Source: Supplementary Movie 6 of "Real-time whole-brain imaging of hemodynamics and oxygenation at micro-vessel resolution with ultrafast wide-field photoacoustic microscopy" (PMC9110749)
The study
The authors build a fast photoacoustic microscope, which detects ultrasound produced when haemoglobin absorbs laser pulses, and use it to image blood vessels and blood oxygenation over the whole cortex of anaesthetised C57BL/6 mice through a cranial window.

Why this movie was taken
It is the whole-cortex record of the stroke experiment: about 5 min baseline, 5 min after permanent ligation of the left carotid artery, 9 min with the right carotid also clamped, and about 26 min after the clamp is removed. Left panel: vessels imaged at 532 nm (grey). Right panel: oxygen saturation of haemoglobin (sO2) from 532 and 558 nm, in colour; no colour bar is shown, but red is presumably high and blue low. Bottom: vessel area (% of baseline) for left (white) and right (yellow) sides. The printed label gives the phase and the time within it; the graph axis gives total time. Image left/right orientation is not stated. Scale bar 1 mm.

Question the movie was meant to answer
Do the cortical vessels and their oxygenation change during the procedure, and if so when, where, and equally on both sides?

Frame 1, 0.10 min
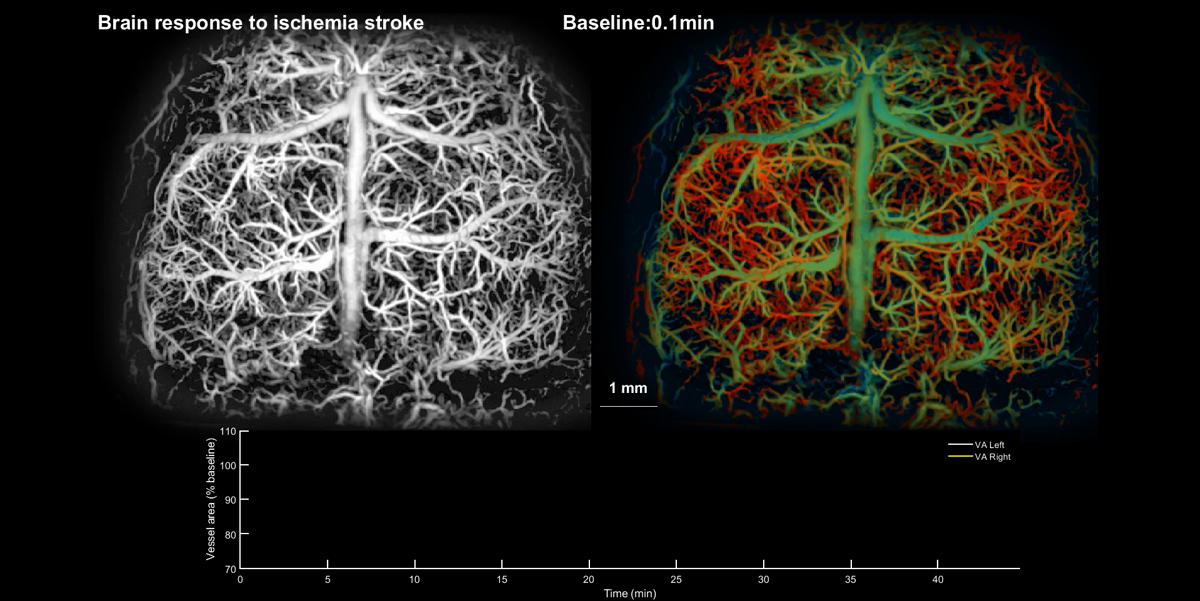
This is the blood supply of the living mouse cortex, made visible by the haemoglobin in its red cells. The carotids and the vertebral-basilar system feed the circle of Willis, whose cerebral arteries send branches over the surface and then down into a capillary bed, where oxygen is unloaded to neurons and glia. Venules collect the blood into surface veins, which drain into the superior sagittal sinus, the broad midline trunk here with large tributaries joining from both hemispheres.

At baseline, both hemispheres are densely filled with blood out to the fine branches, with no obvious perfusion gap on one side. The sinus and its large tributaries read lower in sO2 than many of the finer vessels between them, as expected if veins carry blood that has already given up oxygen; the high-reading vessels probably include arterioles. Oxygenation is patchy but broadly similar on the two sides. The vessel-area traces have not yet begun, so stability cannot be judged.

Tying one carotid will test whether the circle of Willis and surface collaterals can reroute blood; clamping the second will leave mainly the vertebral-basilar supply, and releasing it will test recovery. Vessel area can fall through constriction or through loss of red cells from vessels, so it is not a direct measure of flow.

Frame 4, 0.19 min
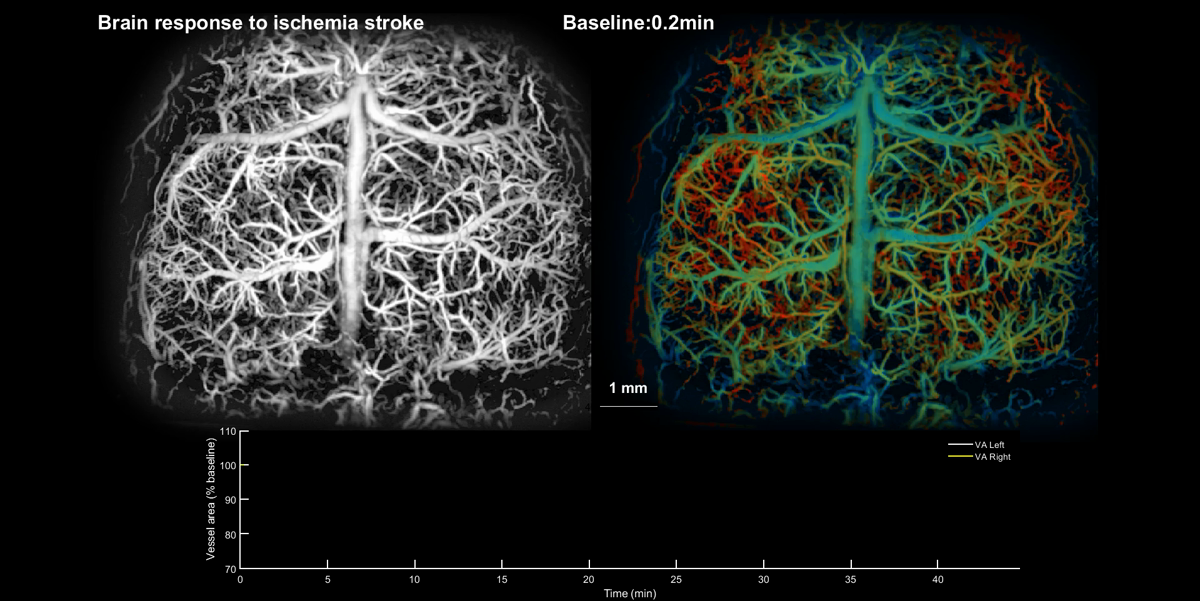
Haemoglobin reads less saturated across the whole cortex within about five seconds, although nothing has yet been done to either carotid. The fall appears in both hemispheres at once, in the sinus and its tributaries as well as in the finer, better-oxygenated vessels between them, while the vessel map at 532 nm is essentially unchanged. The veins still read lower than many of those fine vessels, and some lateral patches stay high.

A local supply problem or a burst of neural activity would not be expected to shift both sides and the draining veins together so quickly. A body-wide dip in arterial oxygen, for example from shallow breathing under anaesthesia, is possible. So is a small drift in the relative 532 and 558 nm signals, which would bias sO2 everywhere; these frames cannot separate the two. Either way, a brief shift in sO2 shared by both sides cannot by itself be read as ischaemia later.

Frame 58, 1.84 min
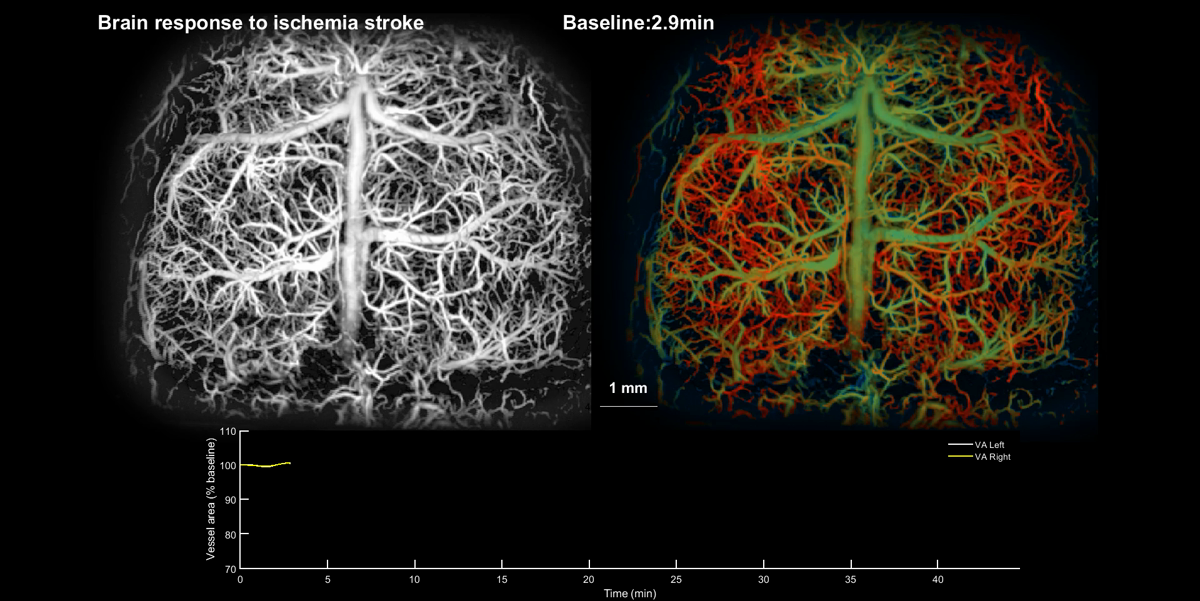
Haemoglobin across the whole cortex recovers from the early dip and, by 2.9 min on the movie's clock, reads more saturated than at 0.2 min. The climb is uneven, with small relapses near 1.1 and 2.0 min. Both hemispheres rise and fall together, as do the sinus, its tributaries and the fine vessels. The veins still read lower than most fine vessels between them, consistent with continuing oxygen extraction.

Vessel area now has a baseline: both sides stay within about 1% of 100%, their traces nearly superimposed, and no vessel visibly drops out. The sO2 swings therefore need no large change in vessel calibre or red-cell filling, although flow could change without showing here. Slow shifts in breathing or anaesthetic depth could move arterial and venous oxygen together; drift between the two wavelengths remains possible. Vessel area is so far the steadier reference for judging ligation, while sO2 effects will need to be sustained or one-sided to stand out.

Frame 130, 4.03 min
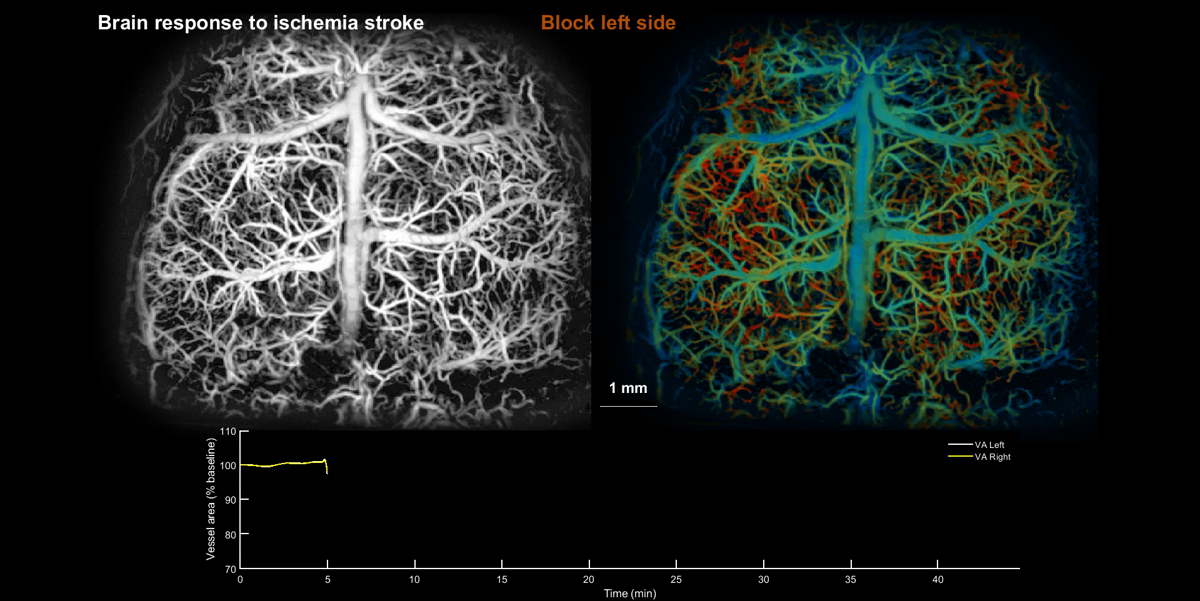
Haemoglobin loses oxygen across the whole cortex just before the left carotid is marked as tied. It stayed well saturated to 3.5 min on the movie's clock, dipped at 4.1 and partly recovered by 4.7; then, between 4.8 and 5.0 min and still under the baseline label, it falls well below that dip in both hemispheres, most clearly in the sinus and its tributaries. The same image is then held, without a running time, while the label announces the left block.

The fall therefore cannot be credited to the ligation. It could reflect handling of the artery, shallower breathing or wavelength drift, since shared swings occurred earlier in baseline, although this is the deepest so far.

The plotted vessel area drops from about 101% to 97-98% at 5 min, but the held map shows the vessels unchanged, so the trace has probably been averaged with later images. Only the last image begins to differ: it appears to mix the held baseline map with the first map after ligation, as fine vessels fade slightly and sO2 starts to rise. In it the anterior tributary on one side stays less saturated than its partner, a first, tentative asymmetry.

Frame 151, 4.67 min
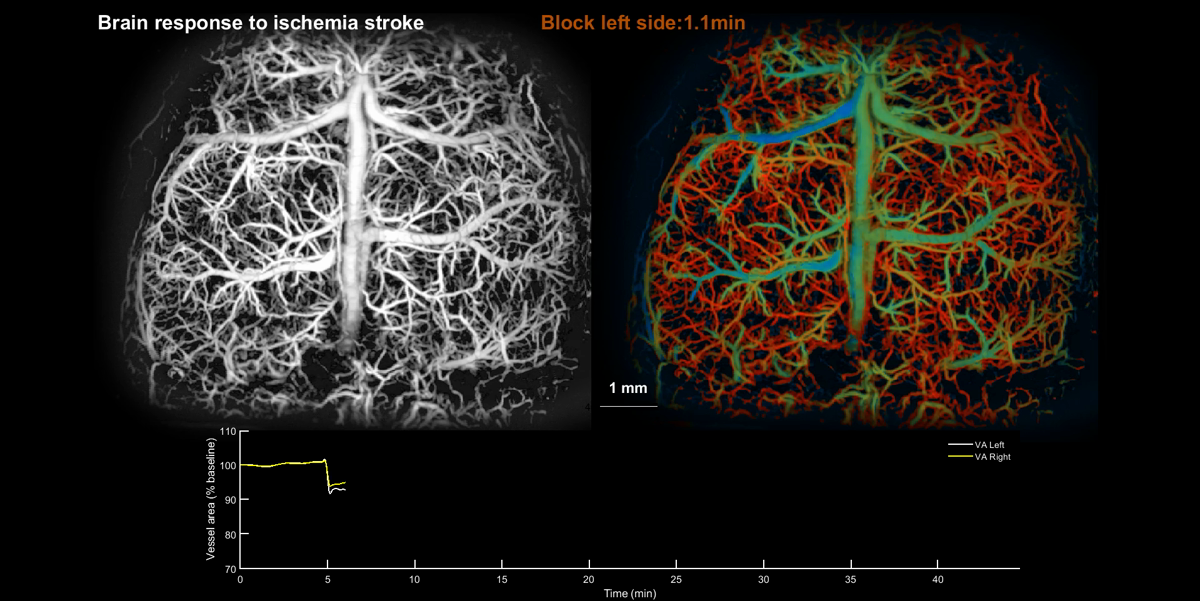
The cortex now divides into a more poorly supplied hemisphere and a better-supplied one, as expected if collaterals only partly replace the tied carotid. The two large veins on one side stay poorly saturated, the anterior one most, while their opposite partners and gradually much of the sinus become more saturated by 1.1 min of block. Slower inflow with greater oxygen extraction probably explains the difference; this side is presumably the ligated left, though orientation is unstated.

The vessel-area traces also separate: within seconds the left falls to about 92% and the right to 94%, then both level off, regaining about a point. The main vessels remain filled, so the loss probably reflects narrowing or fewer red cells in finer vessels on both sides.

Fine vessels rebound to high sO2 across both hemispheres by 0.1 min, so the earlier shared fall now looks transient, and the persistent venous asymmetry is the stronger sign of ligation.

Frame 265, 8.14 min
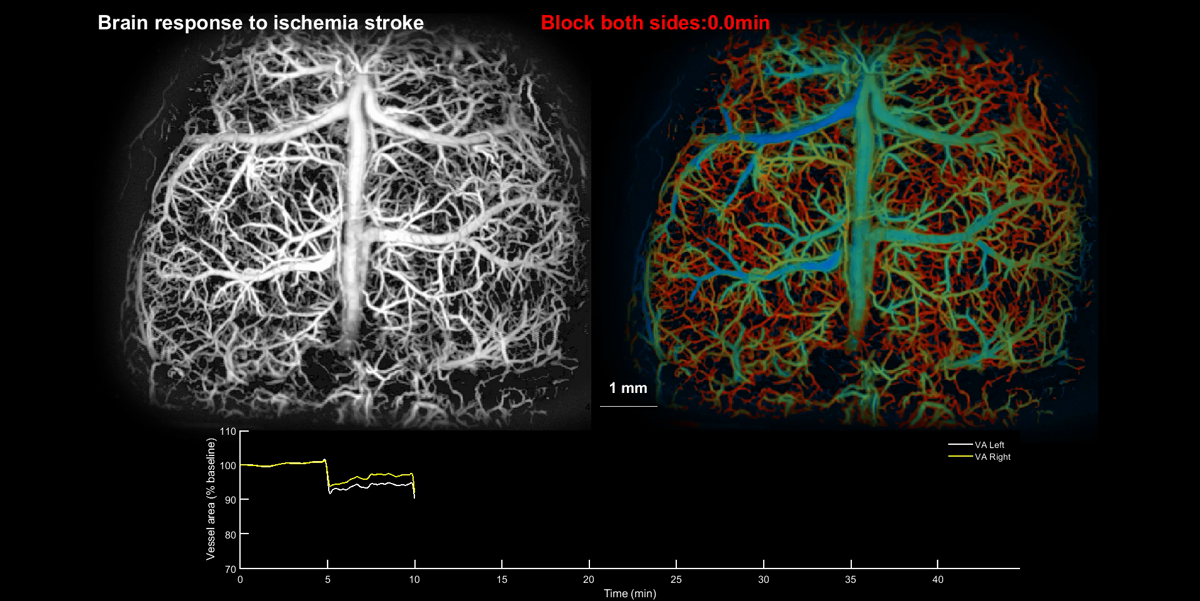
With only the left carotid tied, the cortex regains part of its filled vessel area, and the right side recovers more. By about 7.5 min on the graph the right reaches about 97% and the left about 94%, and both then hold almost level. This fits collateral inflow through the circle of Willis, probably with arteriolar dilation refilling fine vessels, more completely on the intact side.

Oxygenation does not settle with it. Both hemispheres fall at 1.9 min of block, rebound at 3.0, then stay low from 3.9 to 4.6, so the sinus recovery noted earlier did not last. These shared swings resemble those at baseline and may reflect breathing, anaesthesia or wavelength drift. The two poorly saturated veins stay below their opposite partners throughout, which supports a lasting one-sided shortfall.

The plotted vessel area then drops to about 90% as the second block is announced, but the maps still show the one-carotid state: the last image is held without a running time, and even at 0.0 min its vessels are as full as before. The plotted drop has probably been averaged with images not yet shown, so no response to the second clamp can be read here.

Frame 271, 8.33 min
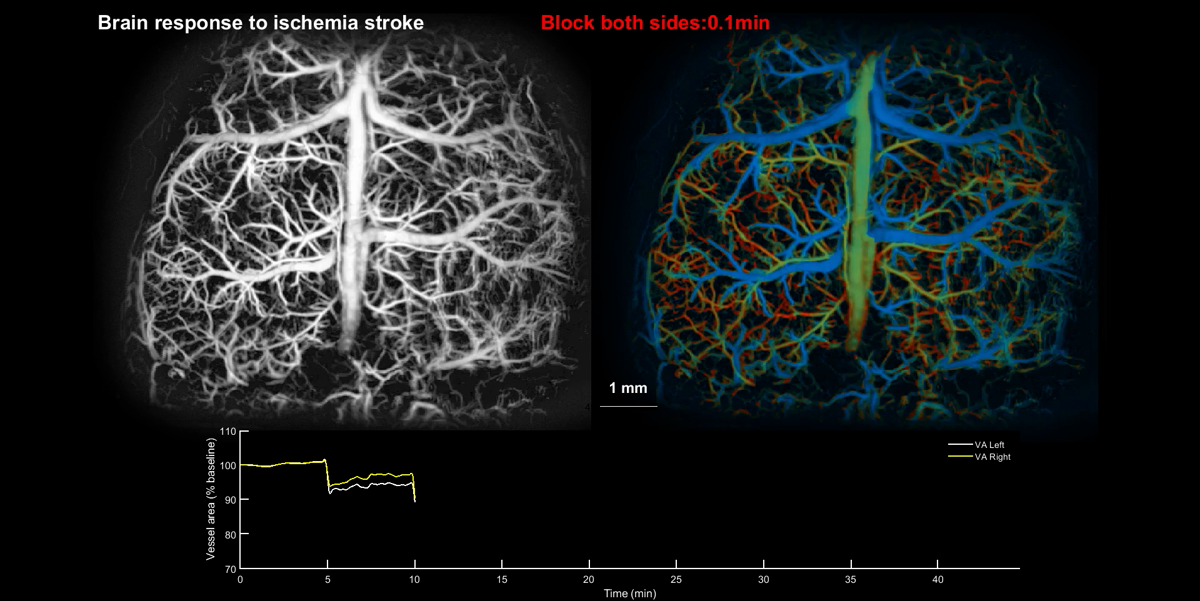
The cortex loses its remaining carotid inflow, and the large veins of both hemispheres become strongly desaturated. The opposite partners of the two already poor veins drop to the same low level, so the venous asymmetry largely disappears, as expected if the intact carotid had been sustaining that side. Slow blood probably spends longer in the capillaries, where tissue extracts more of its oxygen.

Fine vessels fade on both sides by similar amounts, probably because they hold fewer red cells or have narrowed. Some slender branches, probably arterioles, stay relatively well saturated, consistent with residual vertebral-basilar supply. Vessel area is about 89-90%, with the sides hard to separate.

The speed of this response is not resolved. The clamp went on during a held image, and the maps at 0.0-0.1 min behave as running averages of the states before and after it, so the gradual fade over these seconds, and the blurred lateral vessels, say little about real timing.

The sagittal sinus, unexpectedly, reads higher than before. It may hold older blood or receive other inflow while its tributaries deliver little. Because sinus and tributaries move in opposite directions, uniform wavelength drift or a body-wide oxygen fall cannot alone explain the change.

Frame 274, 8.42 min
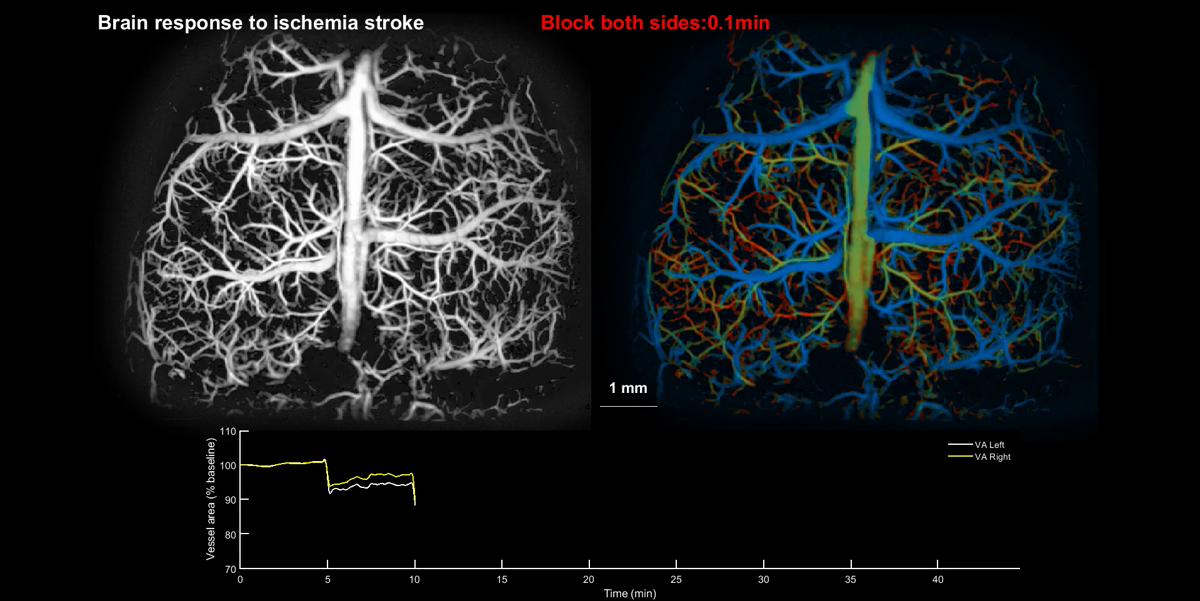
The full bilateral-block state now comes into view: the finest vessels in both hemispheres have lost red-cell filling, while the surface trunks stay full. The faint mesh between branches gives way to dark gaps, including near the midline, and the part of the map covered by visible vessels is about a third smaller than before the clamp, equally on both sides; the sinus, its large tributaries and many slender branches keep their course. This pattern fits low perfusion pressure: the smallest vessels probably narrow, or carry plasma with few red cells, while larger veins hold their blood.

The step from the previous moment is mostly the averaged image clearing to the post-clamp one, so it does not show vessels emptying within these few seconds. The plotted vessel area falls only to roughly 88-89%, with the sides inseparable, far less than the visible thinning. The background also becomes darker and vessel edges sharper across the field, so image processing may exaggerate the loss.

Oxygenation tells the same story: the large veins sit at the low end of the display on both sides, the sinus reads higher still, and scattered slender branches remain well saturated.

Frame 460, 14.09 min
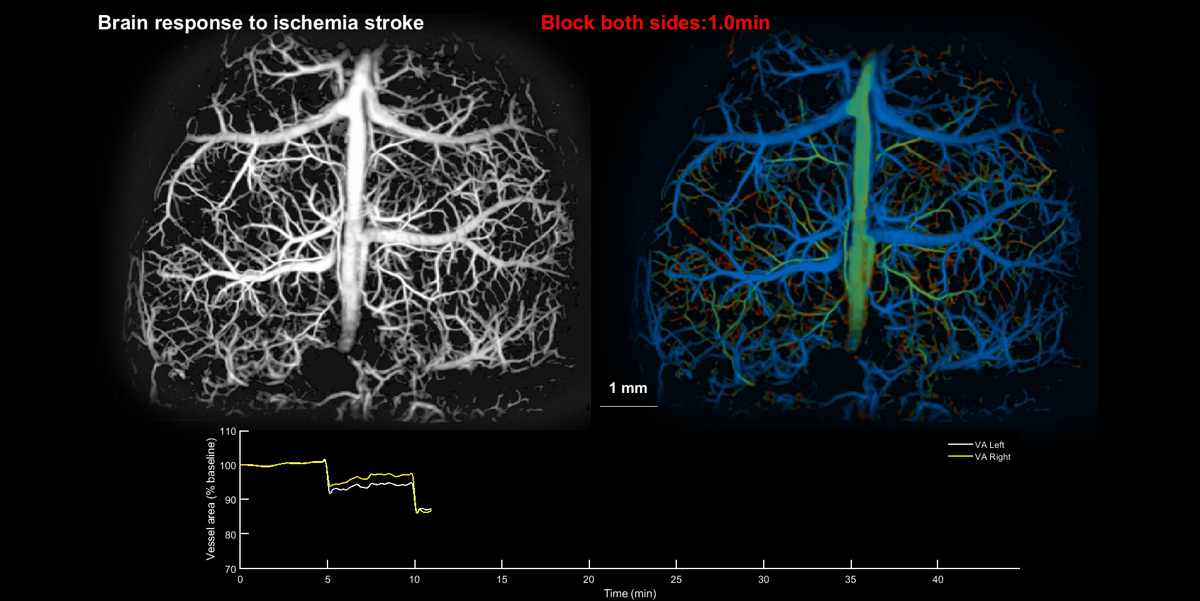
The cortex settles briefly into a low-filling state after losing both carotids, then begins to worsen. Vessel area reaches about 86% by 0.2 min of bilateral block and holds at 86-87% to 1.0 min. The right trace now meets or sits just below the left, so the right has lost about 11 points since its carotid was clamped and the left about 7, which fits the right carotid having been the main support of its own hemisphere. The fast drop and plateau suggest pressure fell and small vessels emptied passively until residual, probably vertebral-basilar, inflow balanced it.

The large veins stay strongly desaturated, at the bottom of the display scale. Fine vessels and likely arterial branches swing together several times, perhaps with breathing or vasomotion. From about 0.9 min, though, the likely arterial branches lose saturation on both sides within about seven seconds, to near the lowest level since the clamp, and the sinus follows.

At the same time vessels at the lateral margin of the presumably left hemisphere start to fade, by about 14% of their 532 nm signal by 1.0 min, against 3% nearer the midline. This local loss suggests constriction or failing inflow beginning there; the plotted area does not yet show it.

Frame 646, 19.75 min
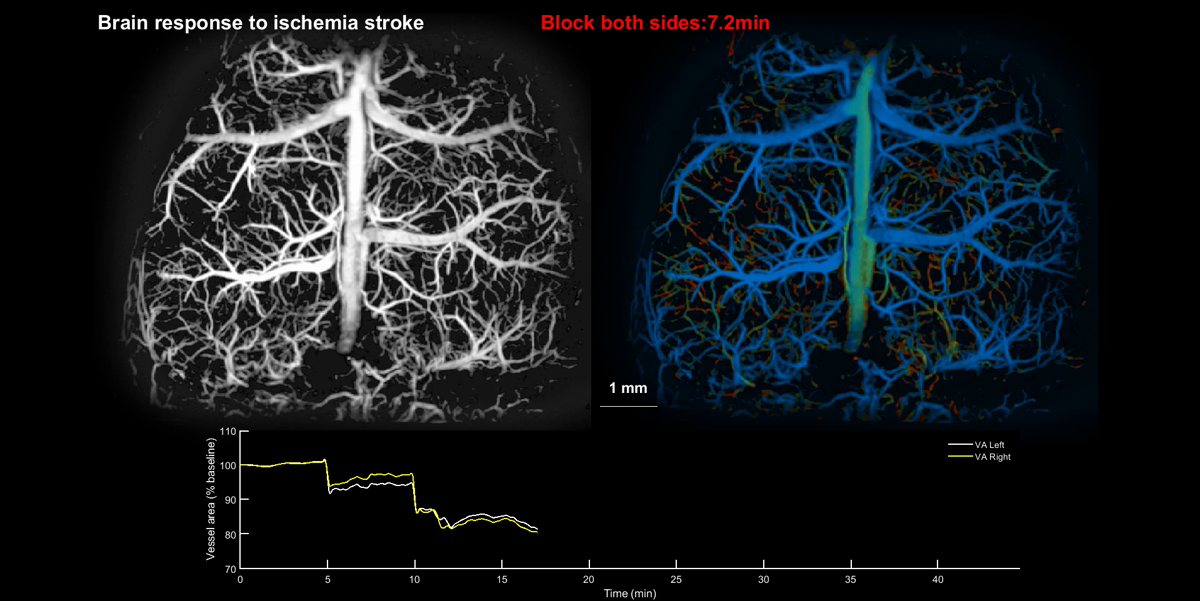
The cortex loses filling a second time, and the loss sweeps across it. From about 1.0 min of bilateral block, slender, better-saturated branches, probably arterioles, thin and desaturate at the lateral margin of the presumably left hemisphere; by 1.2 min the loss has crossed about 2.5 mm toward the midline. The other hemisphere follows at about 1.2-1.3 min, in several patches without a clear direction. The large veins stay filled and desaturated.

A moving front with arteriolar narrowing fits an ischaemic depolarization. In rats, tying both carotids readily triggers one, and flow drops 15-20 s after it (PMC9259535). At roughly 10 mm/min this sweep is faster than the 3-4 mm/min of depolarization in normally perfused rat cortex (PMC9903222), so failing inflow could add to it; no electrical signal is recorded here.

The plotted area falls on both sides from about 1.1 min; the right reaches 82% by 1.5 min, while the left pauses near 84% and reaches 82% at about 2 min. Filling then partly recovers, to about 86% left and 84% right by 4 min, but sags to about 81% by 7.2 min. Sinus sO2 fluctuates without a trend. Scattered high-sO2 fragments in faint vessels are probably unreliable because their signal is weak.

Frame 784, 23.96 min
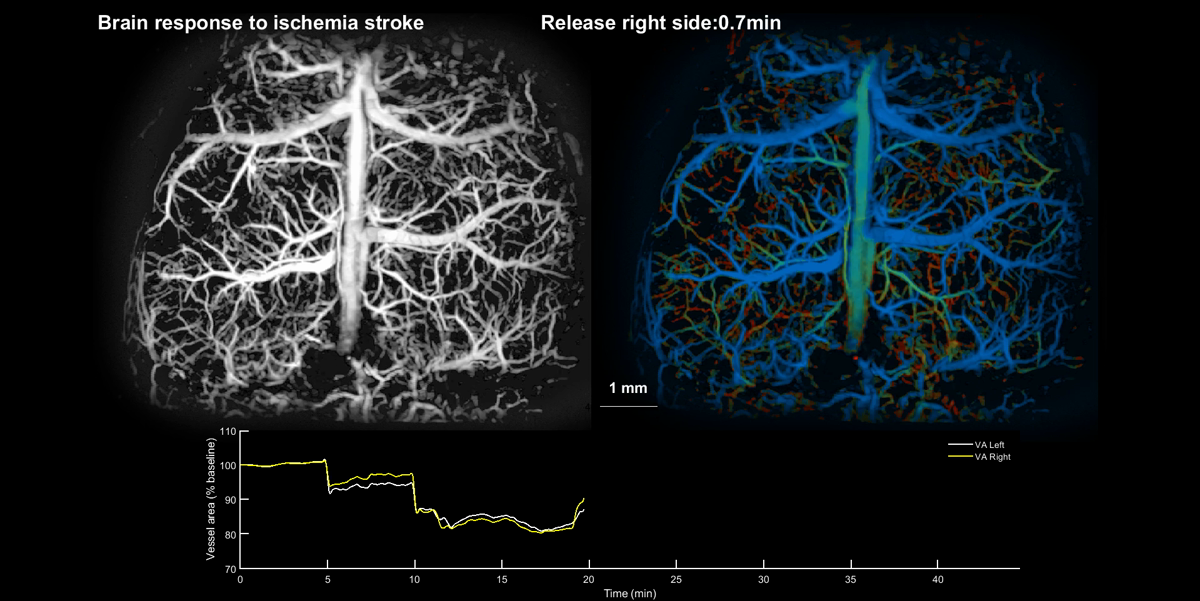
The cortex begins to reperfuse as the right carotid reopens, and its small vessels refill first. Vessel area had bottomed near 81% and crept up to about 82-83% before release, so slight recovery, perhaps through collaterals, preceded it. After release the rise is steep: by 0.7 min the right reaches about 90% and the left about 87%. The right overtakes the left, as expected with the left carotid still tied, while the left's gain suggests blood crossing through the circle of Willis.

Faint branches thicken and reappear between the surface trunks in both hemispheres, so many earlier losses were reversible.

Oxygenation has not yet followed. Slender, probably arterial branches read no better on either side than in the last minutes of the block, and the large veins remain strongly desaturated. The first blood to refill these vessels may be oxygen-poor blood held up during ischaemia, or inflow may still be so slow that oxygen is lost on the way; oxygen-starved tissue may also extract much of the new supply. Refilling therefore precedes any oxygen recovery, and neither side is back to baseline.

